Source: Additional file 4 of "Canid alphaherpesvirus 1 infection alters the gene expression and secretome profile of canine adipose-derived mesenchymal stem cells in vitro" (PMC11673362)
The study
The authors isolate mesenchymal stem cells from the abdominal fat of healthy dogs, grow them in culture, and expose them to a wild-type strain of canid alphaherpesvirus 1 (CHV) isolated from a puppy. They then examine the cultures by live imaging, viral DNA measurement, gene expression and analysis of secreted proteins.

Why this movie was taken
It follows a culture of these stem cells after CHV stock was added; a companion movie does the same for a canine kidney cell line (MDCK). Cells were grown to about 90% confluence before inoculation; the passage experiments used a multiplicity of infection of 0.5 and a two-hour adsorption. Single panel, transmitted-light greyscale, no fluorescent marker, taken on a Lux2 live imaging platform. The donor is not stated, and no uninfected control is shown in this file. The printed clock (days, hours, minutes, seconds) runs from 0 to about 3 d 17.5 h, roughly 20 min per distinct frame (inferred). Whether zero is the moment of inoculation is not stated. Scale bar 200 µm.

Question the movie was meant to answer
Does the appearance or arrangement of the cells change after virus is added and, if so, how, when and where in the field?

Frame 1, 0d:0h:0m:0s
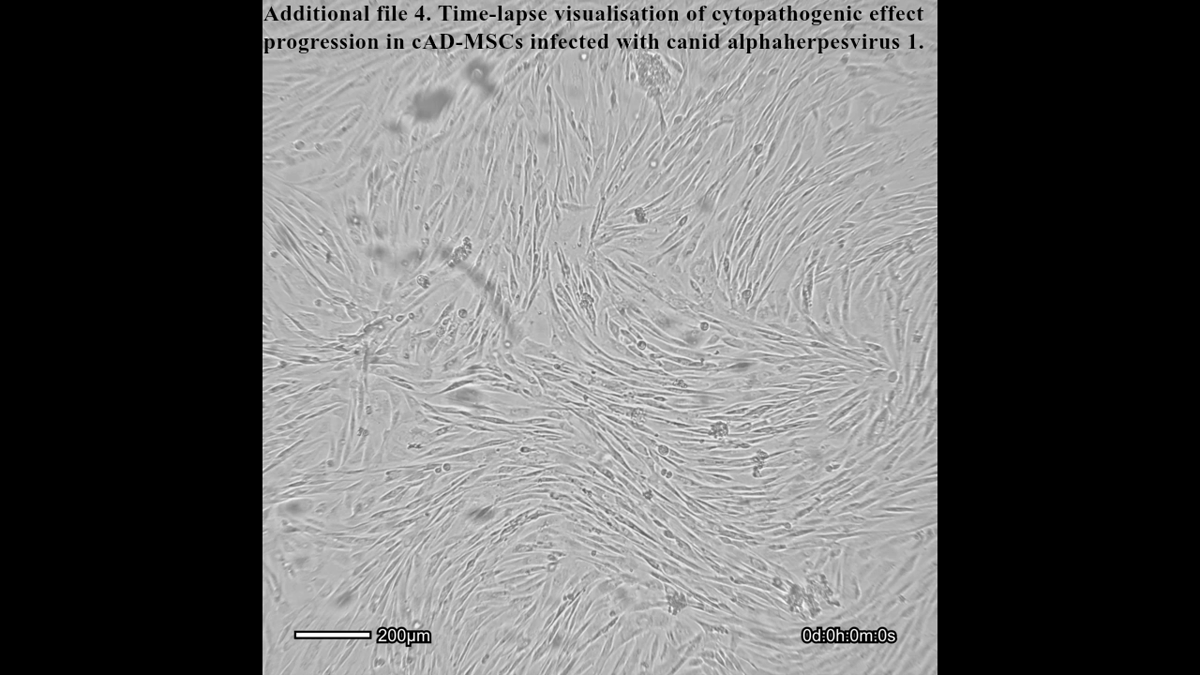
These mesenchymal stem cells from dog fat form a nearly confluent, adherent sheet. Each cell normally holds a long spindle shape through actin stress fibres and adhesions to the dish, and crowded neighbours align with one another, so the sheet organises itself into curving streams. The experiment asks whether canid alphaherpesvirus 1 can enter these cells, replicate and disrupt that architecture. In other alphaherpesvirus infections, viral DNA replicates in the nucleus, host gene expression is suppressed, and the cytoskeleton and adhesions are dismantled, so cells round up and detach; virus also passes directly between touching cells, which a sheet this dense would favour.

At this moment the sheet is largely intact. Most cells are thin, spread and aligned, with small cell-poor gaps where streams of different orientation meet, as expected from packing elongated cells. A few single round cells and granular clumps already sit among or on the sheet. They are probably dividing or dying cells and aggregated dead cells or debris, and one frame cannot separate these. They set a baseline: rounding alone will not indicate infection unless it increases or spreads. Because the clock may not start at inoculation, and entry is invisible without a label, this frame cannot tell whether virus is already inside.

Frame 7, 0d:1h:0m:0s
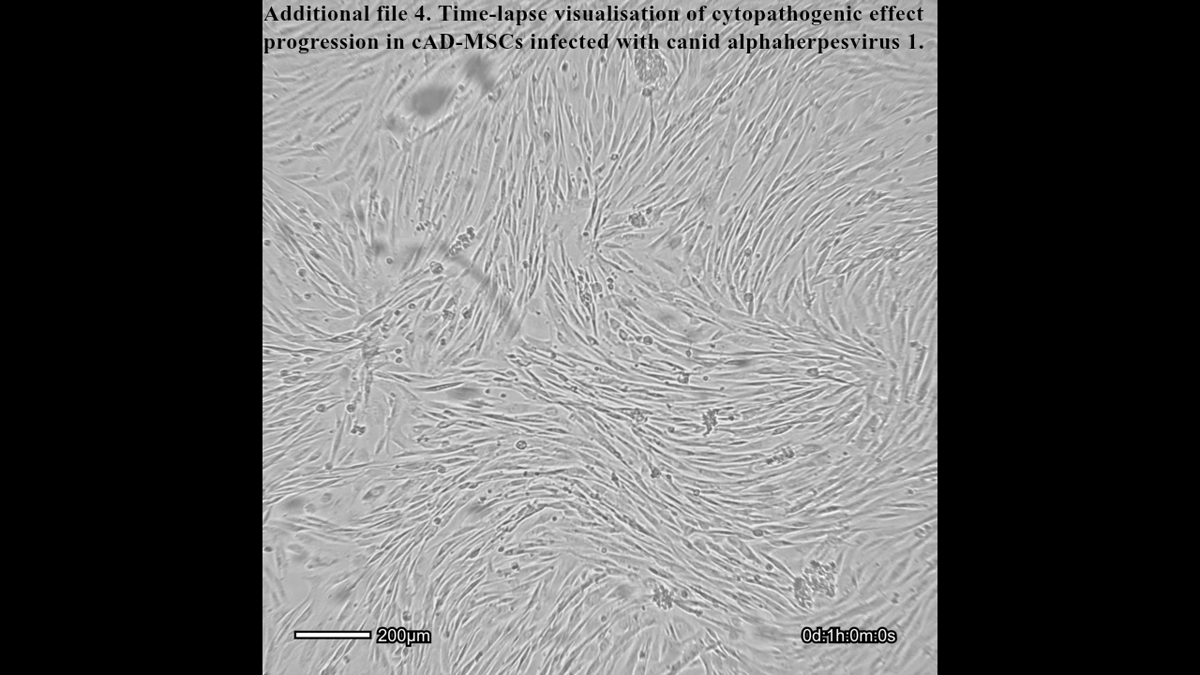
The stem cells keep their architecture through this first hour: they stay long, spread and aligned in the same curving streams, and the gaps between streams do not clearly widen. Their stress fibres and adhesions are therefore probably still holding tension. If virus was added near time zero, this is expected, because alphaherpesviruses generally need several hours of gene expression before cells visibly round up; attachment, entry and capsid transport to the nucleus could be under way unseen.

What moves is mainly the loose material. Several granular clumps shift by tens of micrometres and change outline, and small round bodies relocate or join clumps while the spindle cells beneath barely move. This supports weakly attached dead cells or debris for many of them, carried by medium or by the cells beneath, rather than new infection. The small dark bodies look more numerous, but sharper focus after the first frame makes that count unreliable.

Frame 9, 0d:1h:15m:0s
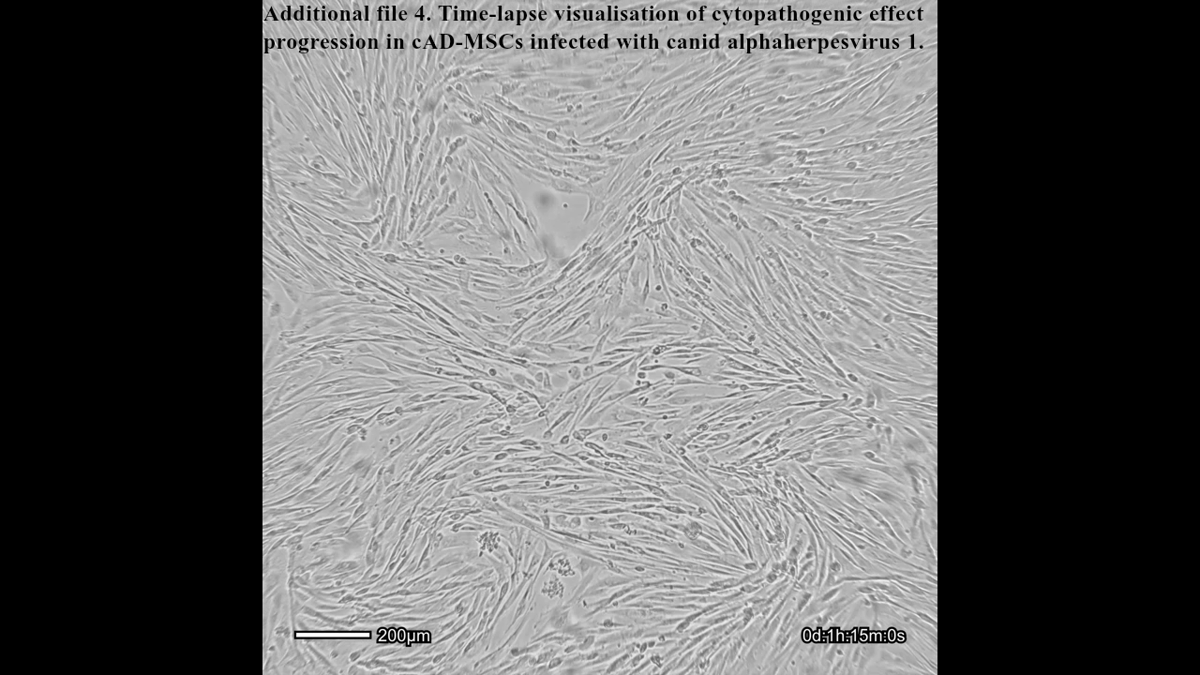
The sheet cannot have rebuilt itself this way in 15 minutes: every stream, gap and clump differs from the previous frame, whereas mesenchymal stem cells typically crawl only tens of micrometres per hour. This is almost certainly a different patch of the culture, probably because the vessel was moved or handled. A pause to add virus or change medium would fit, but the movie does not show it.

The baseline therefore restarts here. These cells are still mostly spindle-shaped, adherent and aligned, so their cytoskeleton and adhesions remain largely functional. A cell-free gap already sits where several streams meet; its smooth, concave border suggests cells pulling along a taut edge, and it should not be read as virus-driven retraction. Many small rounded or thickened bodies lie along the streams. They could be local variation, dividing or dying cells, or brief contraction after handling, so only a later increase in this same patch would point to infection.

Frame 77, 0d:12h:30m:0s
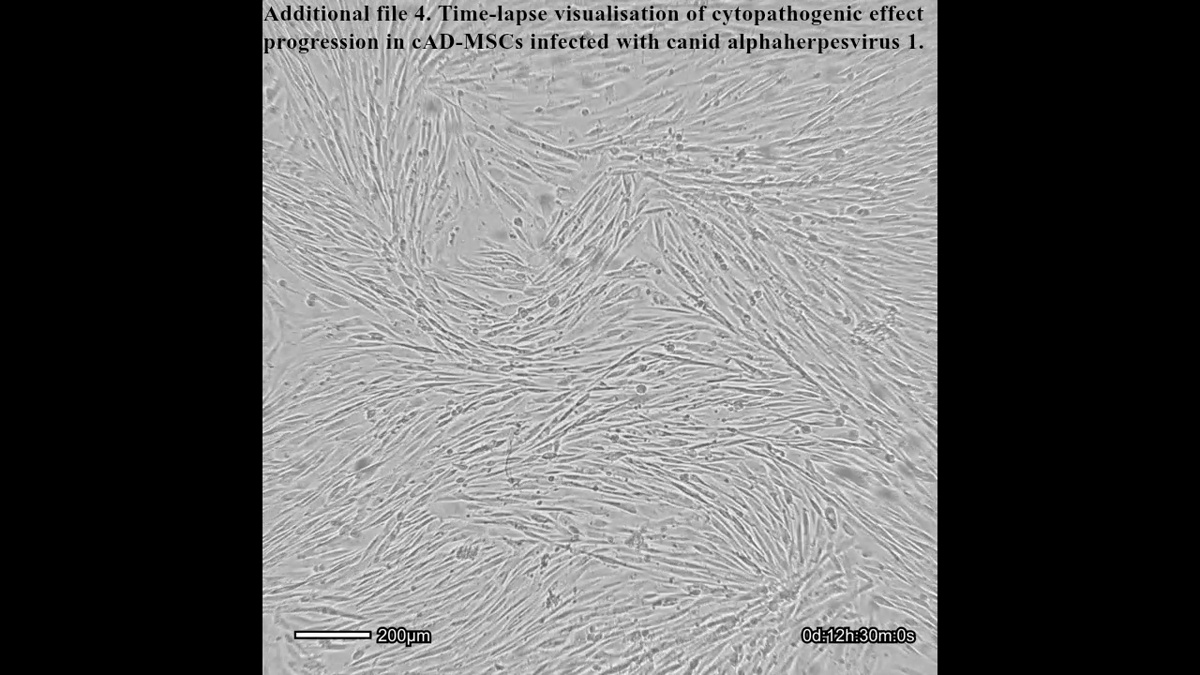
Over these 11 hours the stem cells behave like a motile, healthy sheet rather than a failing one. Cells from the bordering streams move into the cell-free gap, which is clearly narrower by 5 h and largely filled by about 7 h. A second cell-poor patch opens beside it by 5 h, with its own taut, concave edge, and changes shape but persists at 12.5 h. This suggests that cells are being redistributed, though division may add some. In the centre, crossing streams merge into smoother, more parallel arcs, as expected when elongated cells crawl and align by contact, which requires working actomyosin and adhesions.

The thickened bodies along the streams become fewer and the cells look slimmer, which favours transient contraction after handling over early infection. Scattered round cells remain without forming a spreading focus, and the granular clumps persist, shifting and changing shape.

So no clear cytopathic effect is visible yet. Virus may be replicating silently, may have infected few cells, or may have been added late; these images cannot distinguish those possibilities.

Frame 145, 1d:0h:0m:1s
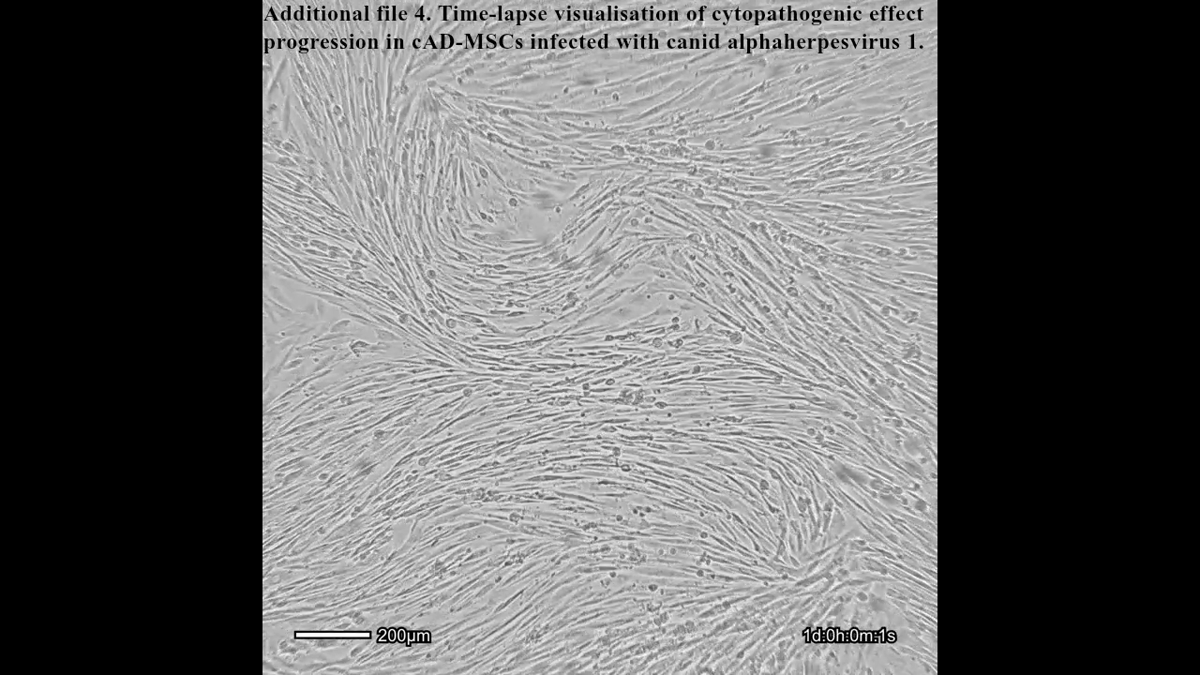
The stem cells are still moving and aligning as a sheet, but a minority now seem to be losing their spread shape. In the centre, streams that crossed at 12.5 h gradually merge into one broad set of parallel arcs, so most cells still have working actomyosin and adhesions. Meanwhile, round and granular bodies become modestly more numerous along the streams, mostly in the later half of the interval. One small cluster appears mid-sheet by about 18 h, and stays nearly in place to 24 h, unlike the drifting clumps seen earlier, so it is probably held by the cells beneath.

This could be the first cytopathic effect: infected cells detaching, perhaps with local spread to neighbours. Division, crowding-related death or trapped debris remain possible, and without an uninfected control they cannot be excluded. Cell-poor patches enlarge at the left margin and between central streams, but their neighbours stay long and aligned, so stream rearrangement explains these openings as well as cell loss.

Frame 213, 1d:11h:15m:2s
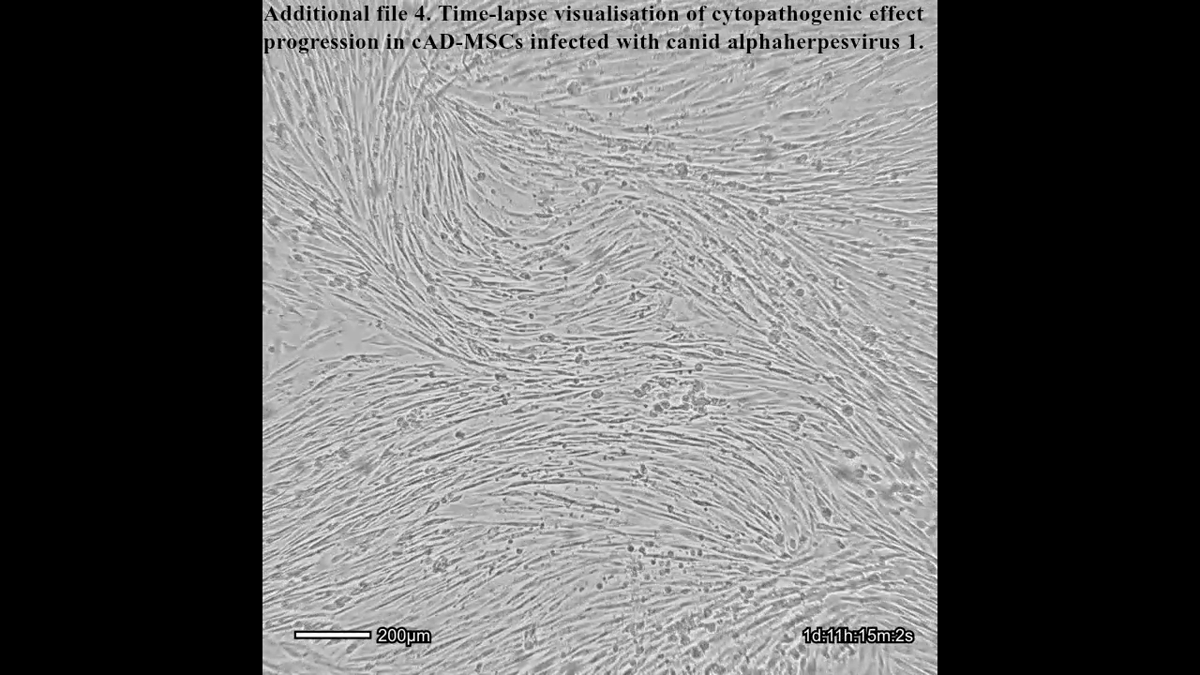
A local focus of cell rounding now appears to be growing within a sheet that otherwise still works. The small mid-sheet cluster widens from about 75 µm to over 200 µm, most clearly after about 1 d 5 h, as distinct round cells join its granular material. A pale, cell-poor strip opens beside it, while the spindle cells just outside stay long and aligned. Growth in one place weakens the trapped-debris explanation and fits infected cells losing adhesion and passing virus to their neighbours, as in an early herpesvirus plaque. Drifting dead cells could still collect there, and the virus itself is not visible.

It is not the only site. More small round bodies line the streams below this focus, a few round cells gather on the upper edge of the left-hand gap, and another small group forms near the right edge, where granular debris already lay. Elsewhere, the upper central gap largely fills and the surrounding arcs persist, so most cells still keep contractile, adhesive cytoskeletons. Any cytopathic effect is therefore patchy, either because few cells were infected initially or because infected cells respond at different times.

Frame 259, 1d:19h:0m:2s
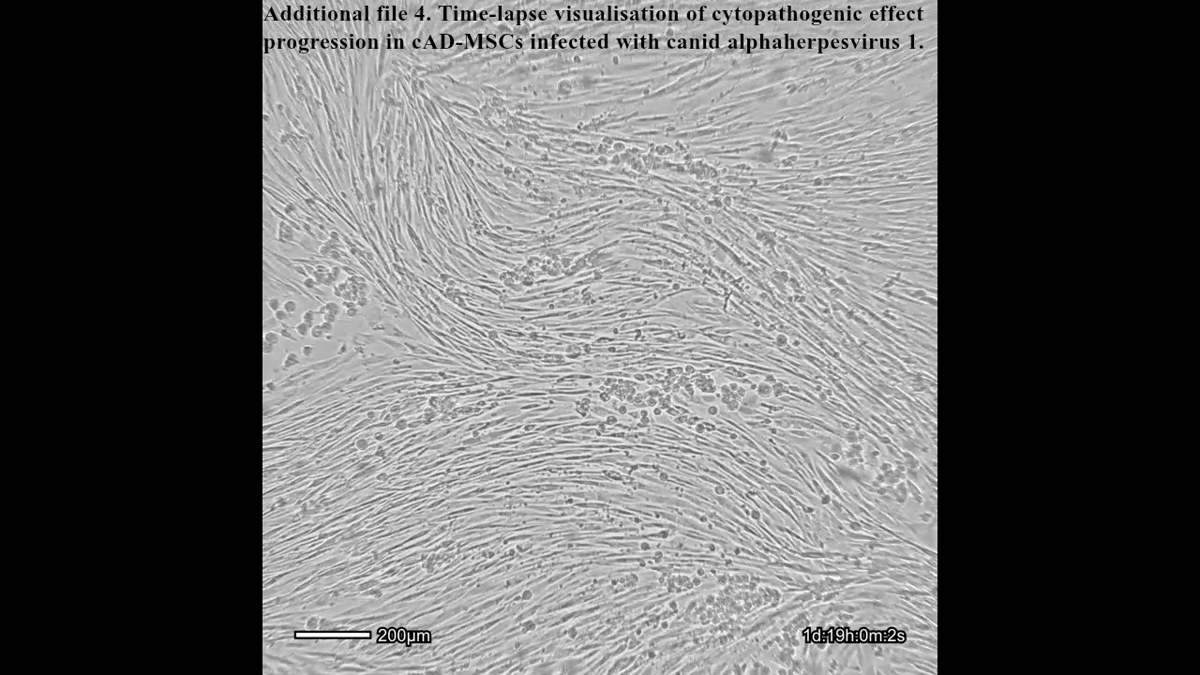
Cell rounding has gone from one main focus to several, making virus-driven cytopathic effect the best explanation, although no uninfected control excludes other causes of death. The mid-sheet focus roughly doubles in length to about 500 µm. New clusters gather from about 1 d 14-15 h in the upper and central streams, the small groups beside the left-hand gap and near the right edge enlarge into distinct foci, and the looser site below the mid-sheet focus condenses into a cluster. The left-hand gap preceded the rounding, so it was not itself a virus-made hole.

The affected cells form swollen, grape-like groups, as expected when stress fibres and dish adhesions fail but neighbours still cling together; fusion cannot be judged here. Several foci lengthen along the cell streams, probably because virus passes between long, aligned neighbours, though loose cells may also collect there. Near-simultaneous foci could reflect a second round of infection or delayed responses to the first.

Between foci, cells stay spindle-shaped and the arcs keep smoothing, so most of the sheet still holds its tension.

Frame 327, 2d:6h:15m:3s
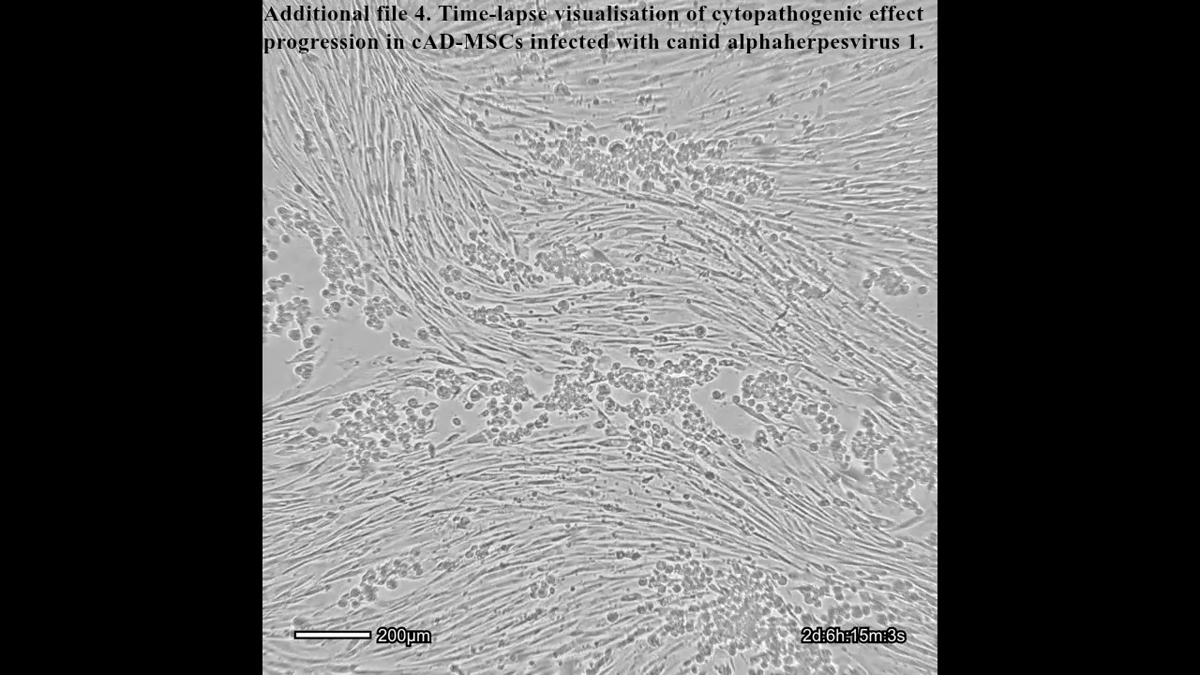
Infection-like damage is now spreading outward from established foci and joining them, rather than striking the whole sheet at once. The mid-sheet focus and its neighbour to the left add round cells at their facing ends and meet by about 2 d 2 h, forming an interrupted band more than 1 mm long. The upper focus roughly doubles to about 650-700 µm along its stream. This steady growth fits virus passing to adjacent cells, with rounding following hours later; retraction and drifting cells may contribute. The lower focus also widens across its stream, so alignment biases spread but does not confine it.

From about 2 d 3 h, bare dish opens inside the band. Rounded cells have probably released their adhesions, while tension in surviving neighbours pulls the edges apart. Round cells now also crowd the enlarged left-hand gap, so cell loss probably contributes there. The right-edge focus extends up its stream toward the band and begins to open too, while smaller groups grow higher on the right edge and as a row at the lower left. Spindle cells between foci still hold their arcs.

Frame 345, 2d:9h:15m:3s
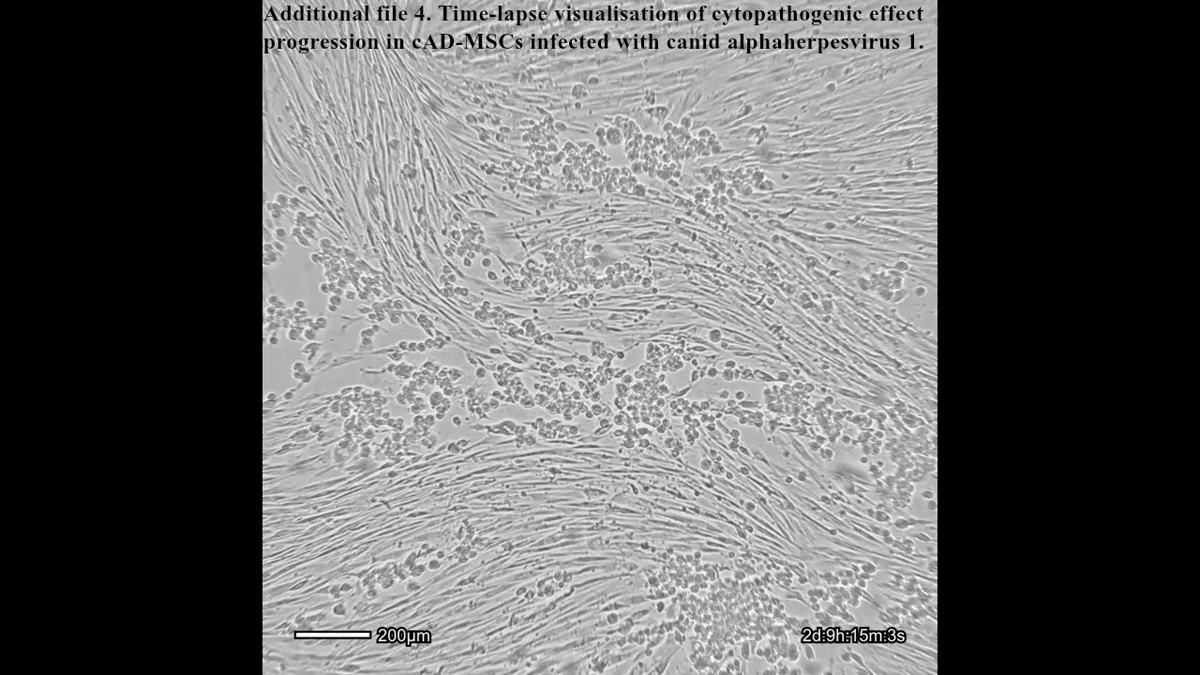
The cytopathic effect is shifting from rounding towards physical failure of the sheet, as damaged foci pull apart and adjoining streams lose their spread cells. In the upper focus, the round cells separate into two groups from about 2 d 7 h 45 min, leaving bare dish between them. In the smaller focus below, the narrow wedge of bare dish already present at its upper-left side widens clearly by about 2 d 8 h 15 min. Clustered cells move largely together, so they probably still cling to one another or to retraction strands after losing much of their grip on the dish, while tension in the surviving sheet helps pull them apart.

Between the left-hand gap and the mid-sheet band, bridging spindle cells give way to short, thick or teardrop-shaped cells and chains of round ones, so the two damaged areas nearly join. The teardrop forms are probably cells caught mid-retraction. Round cells also extend along the lower-left stream and towards the lower right, fitting continued local spread. The main intervening arcs still hold, so many cells remain uninfected or not yet visibly affected.

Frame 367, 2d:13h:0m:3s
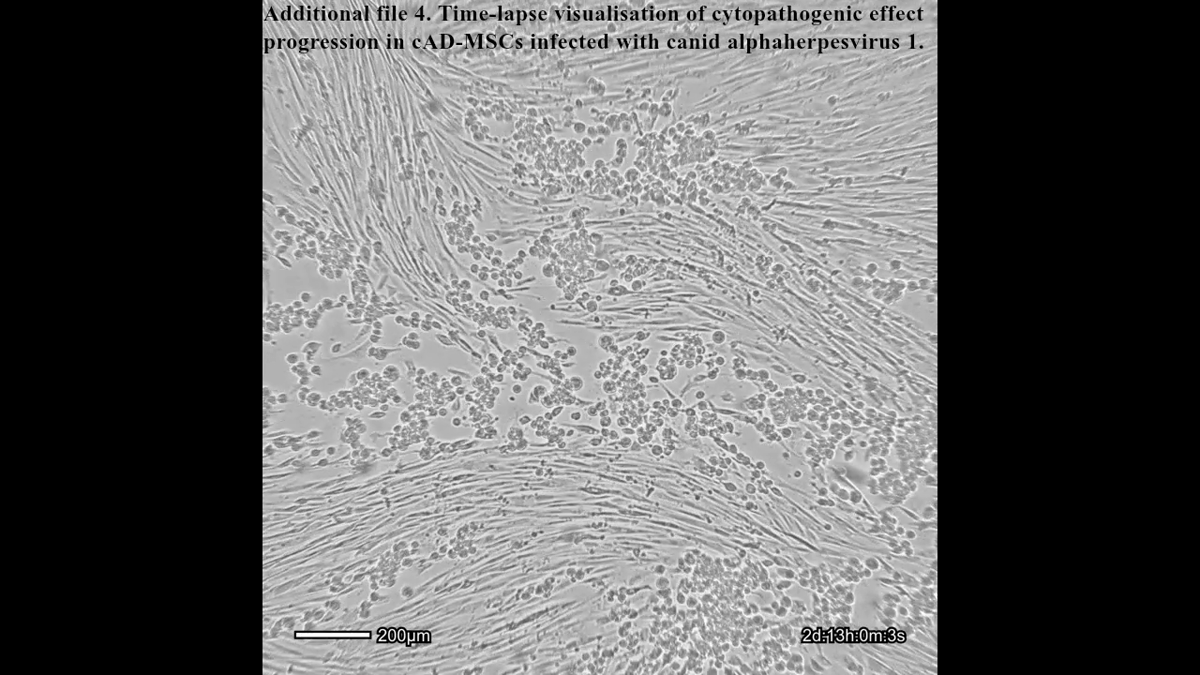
The damage now severs one of the sheet's load-bearing streams. Along the inner bend of the stream descending from the upper left, spindle cells round up in rows, linking separate clusters into chains by about 2 d 11 h. Such rows fit virus passing between aligned neighbours, followed by loss of stress fibres and adhesions. The spindle cells linking this bend to the central streams then thin out, and between about 2 d 12 h 15 min and 2 d 13 h the bare space there opens clearly, roughly tripling in area. That late opening after gradual rounding suggests that the last attached cells carried the tension until they let go and the surviving edges recoiled.

The left-hand gap and mid-sheet band now form one broad damaged zone, with rounded cells gathered into islands and strands. Round cells ring the bare patch in the upper focus, and small gaps persist and change shape along the right side of the lower-right focus. The broad arc below the band stays spread and aligned, so proximity alone has not yet caused visible collapse there; infection may be delayed or less efficient across streams.

